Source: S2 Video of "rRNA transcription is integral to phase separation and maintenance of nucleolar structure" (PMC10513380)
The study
The authors use mouse embryos lacking RNA polymerase I subunits, and embryos and human induced pluripotent stem cells (hiPSCs) treated with the polymerase I inhibitor BMH-21, to ask how ribosomal RNA transcription relates to nucleolar structure.

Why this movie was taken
It is a half-FRAP experiment (fluorescence recovery after photobleaching) in living hiPSCs, line AICS-0086 cl.147. RFP-tagged NPM1, shown in grey, marks the granular component, the outer compartment of the nucleolus. Left panel: control cell; right panel: BMH-21-treated cell. Five frames are taken rapidly before bleaching; then a 561 nm laser bleaches half of the granular component in under 2 s, and imaging continues every 0.5 s for 2 minutes. Spinning-disc confocal, 60x objective. No clock is printed; a scale bar is drawn in the right panel, but its length is not stated for this movie. The duration of BMH-21 treatment before filming is not stated.

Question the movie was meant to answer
How does NPM1 fluorescence in the granular component behave over time after half of it is bleached, in control and in BMH-21-treated cells?

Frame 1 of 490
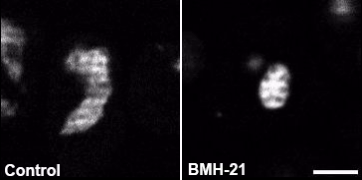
In each nucleus, RNA polymerase I transcribes ribosomal DNA at the border between the fibrillar centre and the dense fibrillar component, and the new pre-rRNA moves outward into the granular component, where NPM1 helps assemble ribosomal subunits. From other work, NPM1 pentamers bind each other, rRNA and arginine-rich proteins weakly and at many sites, so the granular component behaves as a condensate whose molecules keep exchanging within it and with the nucleoplasm. BMH-21 intercalates into GC-rich rDNA and stops polymerase I, cutting off the supply of nascent rRNA. Bleaching half of one granular component will test whether NPM1 still moves: unbleached molecules mixing in from the other half should dim that half markedly as the bleached one recovers, whereas exchange through the nucleoplasm should dim it less (PMC9758202).

Both granular components still hold NPM1 throughout, so this appears to be the pre-bleach state. The control nucleolus is long, bent and irregular, with darker pockets that are probably fibrillar regions excluding NPM1. The treated nucleolus is compact, ovoid and smooth-edged, as expected if a condensate relaxes toward a rounder shape once transcription no longer drives it out of equilibrium. NPM1 remains concentrated there, but shape alone cannot reveal its mobility, and this is one cell per condition.

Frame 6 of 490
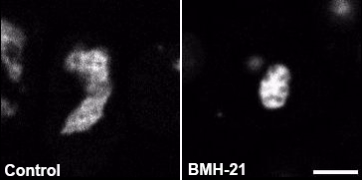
Neither granular component has visibly changed, and no half has yet lost its NPM1 signal, so both cells are still at their pre-bleach steady state. That does not mean NPM1 is standing still: labelled molecules trading places with identical ones leave the signal unchanged, which is why bleaching is needed. The stable outlines and overall signal do show that little is lost to imaging or to nucleolar movement over these few frames, giving a clean baseline.

The fine bands across both nucleoli shift between frames and are probably an imaging effect, so only the persistent dark pockets are likely to be NPM1-poor regions. In the treated nucleolus some of these lie near the edge, which would fit fibrillar material moving outward, as known after polymerase I inhibition, but no fibrillar marker is shown. The control's two lobes stay joined by a dimmer neck, which could slow mixing between them whatever NPM1's local mobility.

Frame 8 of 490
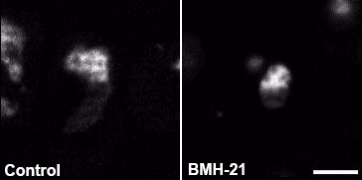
The laser has destroyed the RFP on NPM1 in one half of each granular component. The proteins themselves are presumably still in place, only dark, since the bleached regions keep their faint outlines and the unbleached halves keep their shape and signal. This is now a non-equilibrium distribution of label in a condensate whose total NPM1 has probably barely changed.

In the control, the neck and the whole far lobe have gone dark, with a sharp border at the base of the bright lobe. Little NPM1 can therefore have crossed during the brief bleach. The treated nucleolus also has a clear border, but its dark half keeps more signal, which could be incomplete bleaching, out-of-focus light or NPM1 already entering; one time point cannot separate these.

Geometry will matter: diffusion time grows with distance squared, and bright NPM1 must travel much farther to fill the control's elongated lobe than the treated cell's small half.

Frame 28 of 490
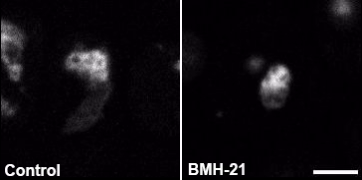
NPM1 in the granular component is mobile in both cells: about 5 s after bleaching, molecules that still carry working RFP have begun to appear in the darkened halves. In the treated nucleolus, the sharp border softens and the bleached half rises from about a fifth to about a third of the unbleached half, each compared with its own pre-bleach level. The unbleached half has already lost about 8% of its signal while the total in the nucleolus hardly changes. That exchange fits NPM1 mixing between the halves, so stopping polymerase I has not locked it in place.

In the control, the bleached lobe rises from about 14% to 20%, almost equally from beyond the neck out to the tip, and the bright lobe falls by about 6%. Diffusion through the neck should reach the tip last, so some NPM1 probably leaves the bright lobe and arrives through the nucleoplasm, or from granular component above or below the plane. RFP recovering from a reversible dark state could add a little, but alone it would raise the total, which does not rise. The control lobe's greater length prevents a direct comparison of mobility.

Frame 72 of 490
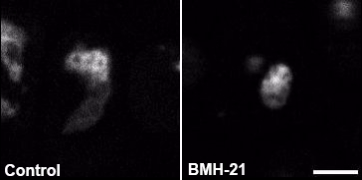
NPM1 keeps redistributing in both granular components, but the bright and bleached halves have not yet evened out in either. In the treated nucleolus, about 16 s after bleaching, the step at the bleach border has widened into a gradual slope, and the bleached half has reached about 39% of the unbleached half relative to their starting levels. The unbleached half has dimmed further while the nucleolus as a whole has lost only about 4% since bleaching. That balance supports internal mixing: bright molecules enter the bleached half as dark ones move the other way, with little loss to imaging. The separate small NPM1 body nearby fades more, which could mean that it exchanges NPM1 with the nucleoplasm or is leaving focus.

The control's bleached lobe gains signal more slowly, to about 24%, rather more near the neck than at the tip, and its bright lobe loses little. A narrow connection and long path may explain this without lower local mobility.

The outlines and dark pockets persist while the label spreads, so NPM1 moves through a structure that rearranges much more slowly. The pockets probably contain fibrillar material that still excludes NPM1, including after treatment.

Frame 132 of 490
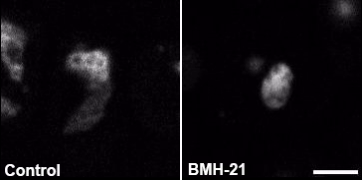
NPM1 continues to cross the treated granular component, but the two halves are still clearly unequal about half a minute after bleaching. Its bleached half has reached roughly 50% of the unbleached half relative to their pre-bleach levels, and signal still falls steadily from the unbleached end to the bleached end. The unbleached half keeps dimming while the nucleolus as a whole barely loses signal, so this is mainly NPM1 moving between halves. Much of it is therefore mobile without polymerase I activity, but the size of any tightly bound fraction cannot be judged yet.

The control is further from even: its bleached lobe has reached about 30%. Its bright lobe has lost about 10% over this interval, although the unbleached neighbouring nucleolus holds its signal, so most of that loss is probably NPM1 leaving rather than imaging. The main drop in signal sits at the neck, and the lobe beyond it is fairly uniform. NPM1 may spread within that lobe faster than it enters through the neck, or arrive through the nucleoplasm along the whole surface. The ring-edged dark pockets in the bright lobe persist, so those NPM1-poor regions stay in place as NPM1 exchanges around them.

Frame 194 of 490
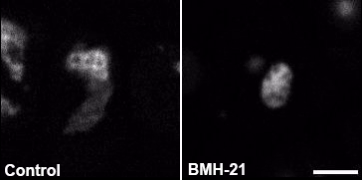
The treated granular component keeps evening out, but a gradient of labelled NPM1 still runs across it. About 46 s after bleaching, the formerly bleached half has reached about 59% of the other half relative to their pre-bleach levels, up from about 49%. Net exchange is slowing as the difference that drives it shrinks. Persistent dark pockets add patchiness, marking where NPM1 cannot accumulate.

In the control, the bleached lobe also keeps gaining over these roughly 15 seconds, from about 30% to 34%, while the sharpest drop in signal stays at the neck and the far lobe brightens almost uniformly. Slow diffusion through a continuous granular component as the only route should have left a longer slope reaching into that lobe. Two explanations fit: a bottleneck, such as a thin bridge or two nucleoli that touch without fully merging, with fast mixing beyond it; or supply from the nucleoplasm along the whole lobe. A single plane cannot distinguish these. Either way, the contrast between panels cannot yet be read as BMH-21 speeding up NPM1.

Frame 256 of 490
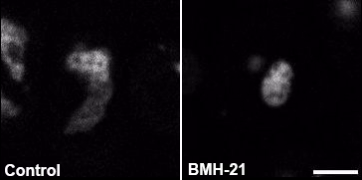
Labelled NPM1 in the treated granular component is still moving from the unbleached into the bleached half, about a minute after bleaching. The bleached half keeps rising, to about 63% of the other half relative to pre-bleach levels, while the unbleached half falls slightly, so the halves are converging rather than dimming together. The old border is no longer a step but a shallow slope. A dark, curved pocket persists near the formerly bleached end, and it was already there before bleaching. This is more likely a region that excludes NPM1 than a patch of immobile protein.

The control is also moving toward evenness, its bleached lobe now at about 39%. Its bright lobe dims by about 5% over this interval; the unbleached neighbour also fluctuates by about that much, so the interval alone does not separate export from imaging loss. Across the movie so far, however, the bright lobe has lost far more than that neighbour. Bright NPM1 is therefore still arriving in the bleached lobe, through the neck or from the nucleoplasm. The drop between lobes is smaller but stays at the neck. The control's recovery is slow rather than stopped, and its bleached NPM1 cannot be called an immobile fraction.

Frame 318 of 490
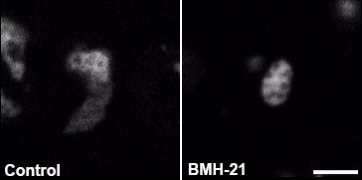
Both nucleoli continue the same slow redistribution over these roughly 15 seconds. In the treated granular component, labelled NPM1 keeps accumulating in the formerly bleached half, now at about 70% of the other half relative to pre-bleach levels, while the unbleached half dims a little more. The total in this nucleolus stays almost constant, so NPM1 is still changing places between halves and the remaining shallow slope still reports its movement. The curved pocket at the formerly bleached end and the notches along one side stay dark as NPM1 around them recovers, which strengthens the case that they exclude NPM1. They are probably fibrillar remnants or other NPM1-poor material.

In the control, the bright lobe fades by several per cent and the bleached lobe gains slightly, reaching about 43%. The lobes are still exchanging, directly or through the nucleoplasm, but slowly compared with this two-minute movie. The drop at the neck remains, and the bent outline barely moves.

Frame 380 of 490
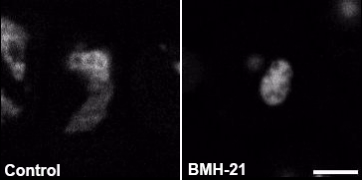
Redistribution slows further in the treated nucleolus over these roughly 15 seconds and continues steadily in the control. In the control, the bleached lobe rises by several per cent while the bright lobe loses a little, bringing it to about 47% of the bright lobe relative to pre-bleach levels. Because the dimmer lobe actually gains signal, bright NPM1 is still arriving there; imaging loss alone would only dim both.

Beyond the neck, NPM1 signal in the bleached lobe is nearly even out to the tip. That fits fast mixing inside the lobe behind a slow entry point, but also supply from the nucleoplasm all along its surface, so the neck need not be the main route.

In the treated granular component, the formerly bleached half has reached about 73% of the other half, so a slight imbalance remains. The curved pocket at the formerly bleached end varies in clarity between single frames, but over many frames its signal stays near half that of the granular component beside it. It is therefore a stable NPM1-poor region. The control's ring-edged pockets also keep their places.

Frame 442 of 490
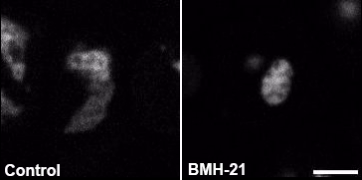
Neither nucleolus visibly enters a new phase over these roughly 15 seconds; both creep on toward evenness. In the treated granular component the formerly bleached half stands at about 75% of the other half relative to pre-bleach levels. No step marks the old bleach border, but the signal still declines gently from the unbleached end. The NPM1-poor pocket near the formerly bleached end stays in place.

In the control, the bleached lobe, nearly even beyond the neck, has reached about 49%, and the drop at the neck persists nearly two minutes after bleaching. Further narrowing of the gap is small over this interval. The two lobes therefore still behave as two slowly exchanging pools of NPM1, each probably well mixed inside. A tightly held NPM1 fraction could also contribute to the remaining deficit in either nucleolus, and a movie ending before the halves even out cannot exclude it.

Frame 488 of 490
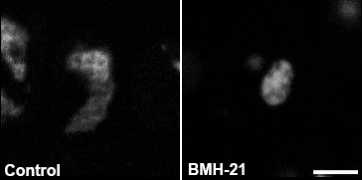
The movie ends with labelled NPM1 only partly redistributed in both nucleoli, though further along in the treated one. Two minutes after bleaching, the bleached half stands at about 77% of the unbleached half in the treated granular component and about 51% in the control, relative to pre-bleach levels. The whole-nucleolus signal has fallen only about 5% and 8% since bleaching, while each unbleached half has lost about 30%, so exchange between halves, not imaging loss, accounts for most of the change. NPM1 is mobile without polymerase I activity.

Whether it is more mobile is not settled. In other work, NPM1 mobility rises after polymerase I inhibition (PMC3595268), yet in untreated cells NPM1 already mixes within a minute through far slower rRNA (PMC11089468). The control's bleached lobe is nearly three times as long as the treated cell's bleached half. If both panels share a scale, diffusion would need several times longer to fill it, so geometry can explain the control's lag without NPM1 being retained by rRNA. A bottleneck at the neck is also possible, but the bleach border lies beside it. Separating these needs many nucleoli, corrected for size and imaging loss.

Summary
In active nucleoli, polymerase I supplies pre-rRNA to the granular component, where NPM1 binds rRNA, proteins and itself through many weak contacts. BMH-21 cuts off that supply. The treated granular component is compact and ovoid, the control long and bent, and both hold NPM1 throughout before bleaching.

Each image is shown for about two frames, so 490 frames match one image every 0.5 s for 2 minutes. Bleaching darkens half of each granular component by frame 8. The percentages below compare the bleached with the unbleached half, each relative to its own pre-bleach level. In the treated nucleolus this rises from about 22% to 32% at 5 s (frame 28), 49% at 31 s (frame 132), 63% at 62 s (frame 256) and 77% at 2 minutes (frame 488). In the control it rises from about 14% to 20%, 30%, 39% and 51% at the same times. Both are still rising slowly at the end. Both outlines and the dark pockets largely persist, so NPM1 moves through structures that rearrange far more slowly.

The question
After BMH-21, NPM1 signal spreads into the bleached half while the unbleached half dims by about 30%; the difference between halves is cut in half by about 50 s, but a shallow gradient remains at 2 minutes (frames 28, 132, 256, 488). In the control, the bleached lobe recovers more slowly and less completely, and its bright lobe also loses about 30% (frames 28, 194, 318, 488). After bleaching, the whole-nucleolus signals fall by only about 5% and 8%, so most of this is exchange between halves rather than imaging loss.

The movie clearly shows that NPM1 stays mobile in both nucleoli. It does not settle whether BMH-21 makes NPM1 more mobile. The control's bleached lobe is nearly three times as long, and if both panels share a scale, path length alone could explain its lag; retention by rRNA is possible but not needed. There is one nucleolus per condition.

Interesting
First, the control's bleached lobe brightens almost evenly beyond the neck, with little gradient to the tip (frames 28, 194). Diffusion through the neck alone fits this poorly; diffusion plus exchange through a shared pool, probably the nucleoplasm, fits better. Out-of-focus supply or reversible RFP darkening could contribute. Confidence is moderate. Bleaching an entire nucleolus, then separately depleting nucleoplasmic label by repeated bleaching, would test this.

Second, NPM1-poor pockets are ring-edged and internal in the control but include notches at the edge of the treated nucleolus (frames 194, 318), and they stay dark as NPM1 around them recovers. They may be fibrillar units displaced outward without transcription: in the study's companion time-lapse, UBF gathers at the edge of NPM1 over two to four hours of BMH-21. I am fairly sure that they exclude NPM1, but less sure what they contain here. Imaging UBF and fibrillarin with NPM1 in the bleached cells would identify them.

Third, the lasting drop beside the control's neck may mean that joined lobes exchange poorly, perhaps after incomplete fusion. Confidence is low, because the bleach border lies there too and nucleoplasmic supply to the far lobe would leave a similar pattern. Bleaching within one lobe, away from the neck, and imaging the junction in three dimensions would separate a bottleneck from retained NPM1.

